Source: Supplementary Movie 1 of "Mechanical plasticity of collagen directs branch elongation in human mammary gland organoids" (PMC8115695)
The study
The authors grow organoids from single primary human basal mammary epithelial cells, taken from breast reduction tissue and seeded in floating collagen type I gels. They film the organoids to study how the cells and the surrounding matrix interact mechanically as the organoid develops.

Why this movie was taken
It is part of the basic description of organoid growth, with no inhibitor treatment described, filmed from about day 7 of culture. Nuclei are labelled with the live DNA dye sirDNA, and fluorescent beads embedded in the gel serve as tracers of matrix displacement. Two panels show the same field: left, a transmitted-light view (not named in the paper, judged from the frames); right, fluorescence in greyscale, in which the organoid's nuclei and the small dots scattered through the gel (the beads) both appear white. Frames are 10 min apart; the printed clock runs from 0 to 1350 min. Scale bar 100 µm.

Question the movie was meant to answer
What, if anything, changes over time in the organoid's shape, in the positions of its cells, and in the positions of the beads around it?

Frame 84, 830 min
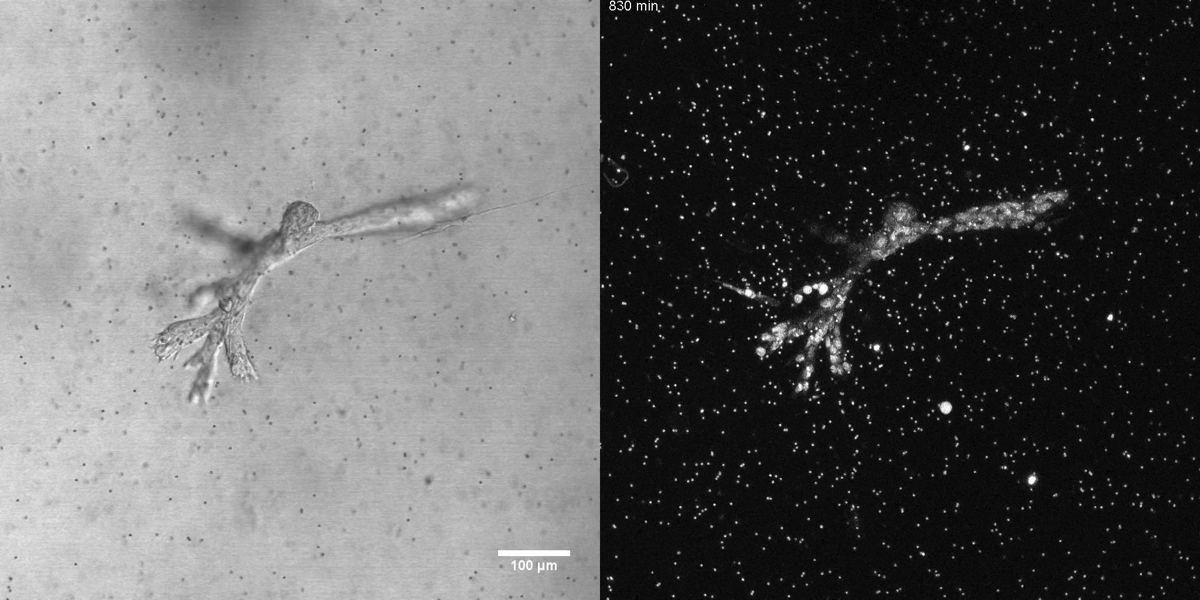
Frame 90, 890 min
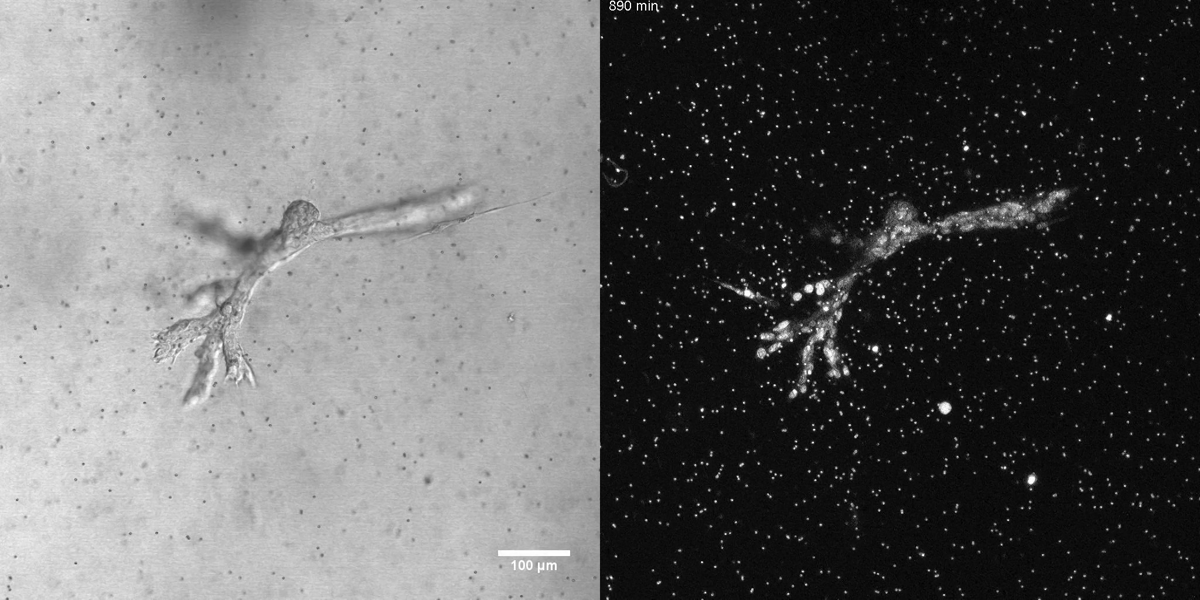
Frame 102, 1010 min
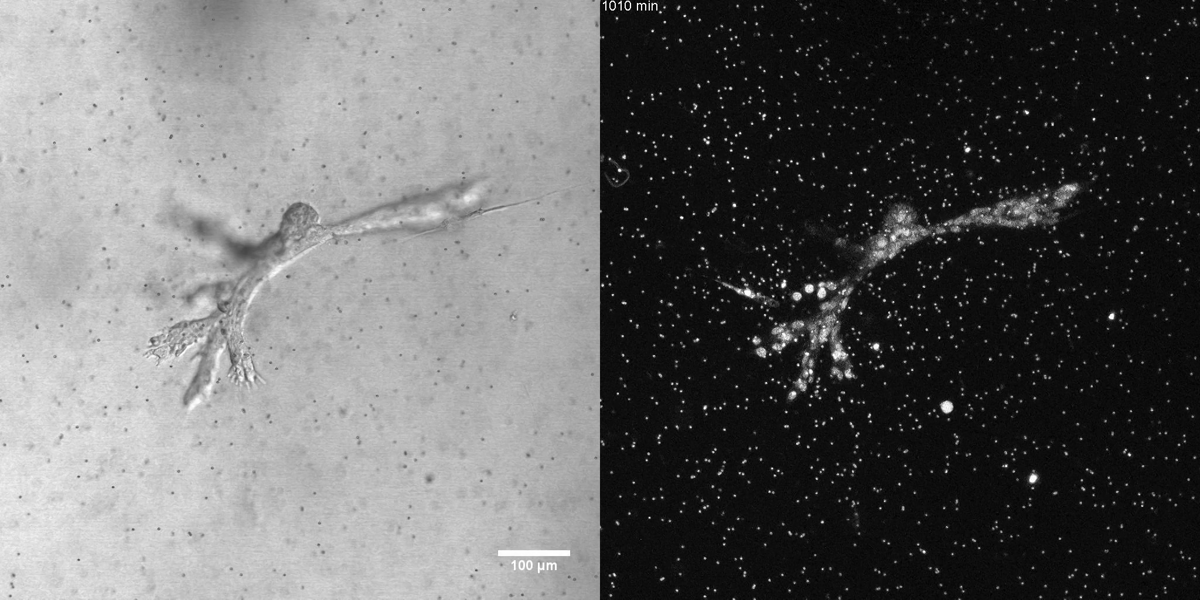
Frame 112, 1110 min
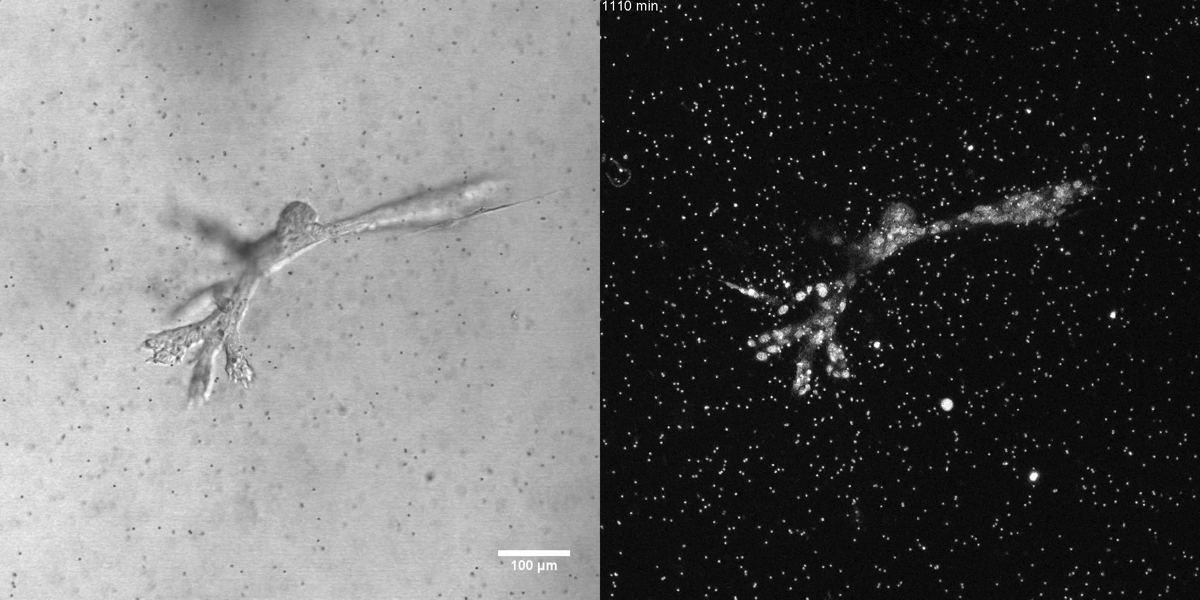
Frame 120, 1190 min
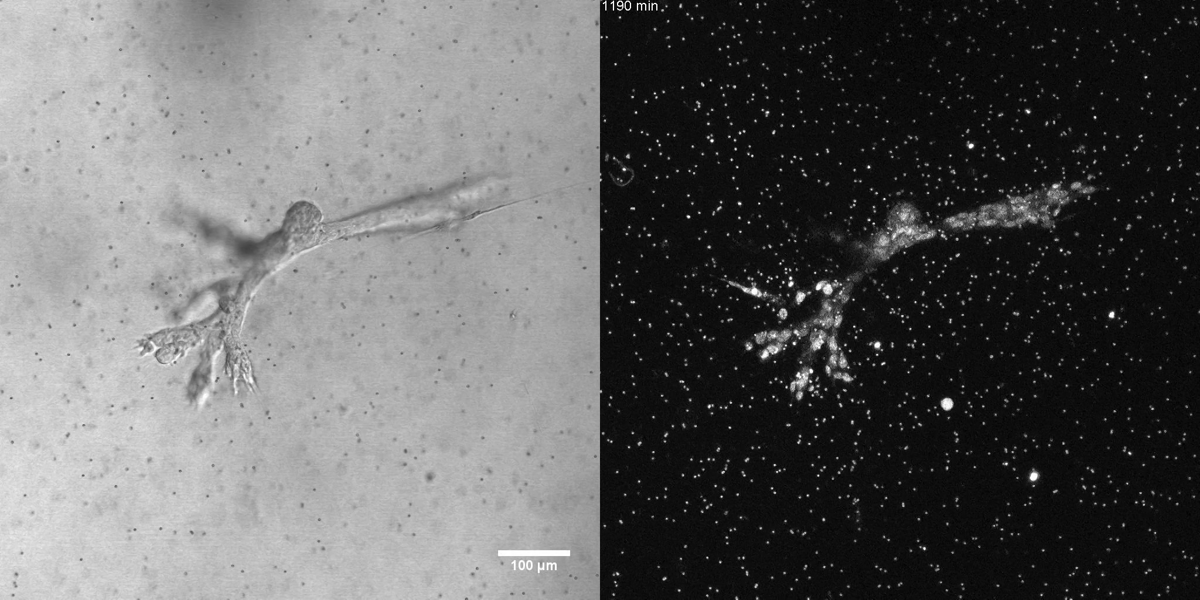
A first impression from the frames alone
Direction of cell streaming inside the arm may be coupled to axial strain of the collagen. Seen and measured in the notes: while arm nuclei stream 20-30 µm outward (about 900-1010 min), beads beyond the two ends separate by about 3 µm, although the gel still converges by about 7 µm across the fork. While the same nuclei move 10-20 µm back with the tip held (1110-1190 min), beads beyond the outer finger and the arm approach by about 11 µm, one of the larger axial approaches. Inference: cells crawling inside the branch may push against a tip clamped in collagen. Outward flow would then ease axial tension or push the gel, and backward flow would pull the tip and gel inward. Back-and-forth branch migration is known in related organoids, but the sign of the accompanying gel strain is the less expected part. Only one full cycle is clear, and the two intervals used different bead pairs.

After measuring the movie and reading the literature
Cell flow in branch matches collagen movement ahead
In one branch of this lab-grown breast organoid, collagen ahead of the tip moved out during one of three outward cell streams and in during both inward streams; the source paper already reports this kind of coupling in 11 organoids.

The first reader proposed that the direction of cell streaming in the compact arm sets the sign of axial strain in the collagen. The needed tests were fixed beads, several cycles, and a second organoid. Fixed beads weakened the claim, several cycles gave mixed counts, and no untreated second movie could be tested.

At 890-1010 min nuclei streamed outward by about 17 µm and beads ahead of the tip moved outward by 2-4 µm; at 1110-1190 min nuclei moved back 12 µm and those beads moved inward 4-7 µm. This one cycle is plain. But outward beads accompanied only 1 of 3 outward phases. Beads moved inward in 2 of 2 inward phases, yet the gel creeps inward anyway, and only one of the two exceeds that creep with both references; a further weak inward phase does not. The two-ended measure fails as stated: fixed pairs do not separate over the full outward phase, opening about 2-3 µm only at 910-980 min, and close by about 3-4 µm later, not typically 11. Beads beyond the fork follow arm flow in only one of six settings.

Over the whole movie nuclear and tip-bead velocity correlate at 0.35-0.65 in all 20 reference choices, with little lag. Without the strong cycle this falls to between -0.05 and 0.56, and the higher values come from far-gel references, where arm and gel moving together contributes. HECD1-treated Movie 7 shows no such correlation (r -0.14); cell flow there is weak and the image coarse, so it is only consistent with the idea.

The source paper reports the effect directly. It says outward motion goes with relaxation and inward motion with large deformation towards the tip, and plots both in Fig 2g for 11 organoids. Fig S1e shows the deformation is in front, not at the sides. The review file describes the same flow comparison. The sign that seemed unexpected is therefore a main published result.

What is seen here is correlation in one arm. Cause is untested in this movie. The paper's Cytochalasin D and laser experiments favour branches under tension that release gel rather than push it; that is inference when applied to this arm. The nearest other papers describe oscillating branch cells and beads moving in phase with cohort length. The finding is a partial, noisy example of a known and published effect.

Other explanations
1) Shared reference or stage drift: nuclei and beads given different reference beads still give r 0.35-0.65; about 5% as sole cause.
2) Arm and neighbouring gel translating together: gel above the arm also correlates with nuclei when far gel is the reference (r 0.53; below the arm 0.18). Against: nuclei vary more per step than gel (SD 0.85 vs 0.34 µm). Contributes; about 25% as main cause of the far-gel correlation.
3) Steady inward pull unrelated to flow direction, plus chance in one strong cycle: fits the 2 failed outward phases and the weak r outside 890-1210 min; about 20%.
4) Outward flow actively pushes gel: not excluded by this movie; about 20-25%.
5) Whole-organoid axial strain: not supported; fork-side beads do not robustly follow arm flow and fixed end pairs do not open over the full outward phase.

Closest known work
PMC8115695 (source; opened, main text and figures): same coupling and sign, n=11 organoids. PMC10903482 (opened, passages): back-and-forth streaming, mean turnaround 108 min, from jamming at the tip; branches not synchronised; no bead coupling in passages read. PMC4499882 (opened, passages): beads move in phase with invading mammary cohort length, with release and retraction. PMC9445099 (opened, passages): back-and-forth motion in pancreatic organoids. Left as new: only the phase-by-phase counts for this arm and the failure of the end-to-end measure.

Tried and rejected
Full-length tracks with one shared reference, unsmoothed: r 0.14. A check mostly paired mismatched references. r 0.64-0.80 in a check is inflated by arm and gel moving together; first-half r there was only 0.34-0.40, p 0.009-0.125. I rely on the grid in a check. Mean bead steps vs far gel in a check were out -0.09, neutral -0.36, in -0.41: inward phases barely differ from neutral. View is two-dimensional; motion in depth untested. No search call found a different earlier report of the exact sign.

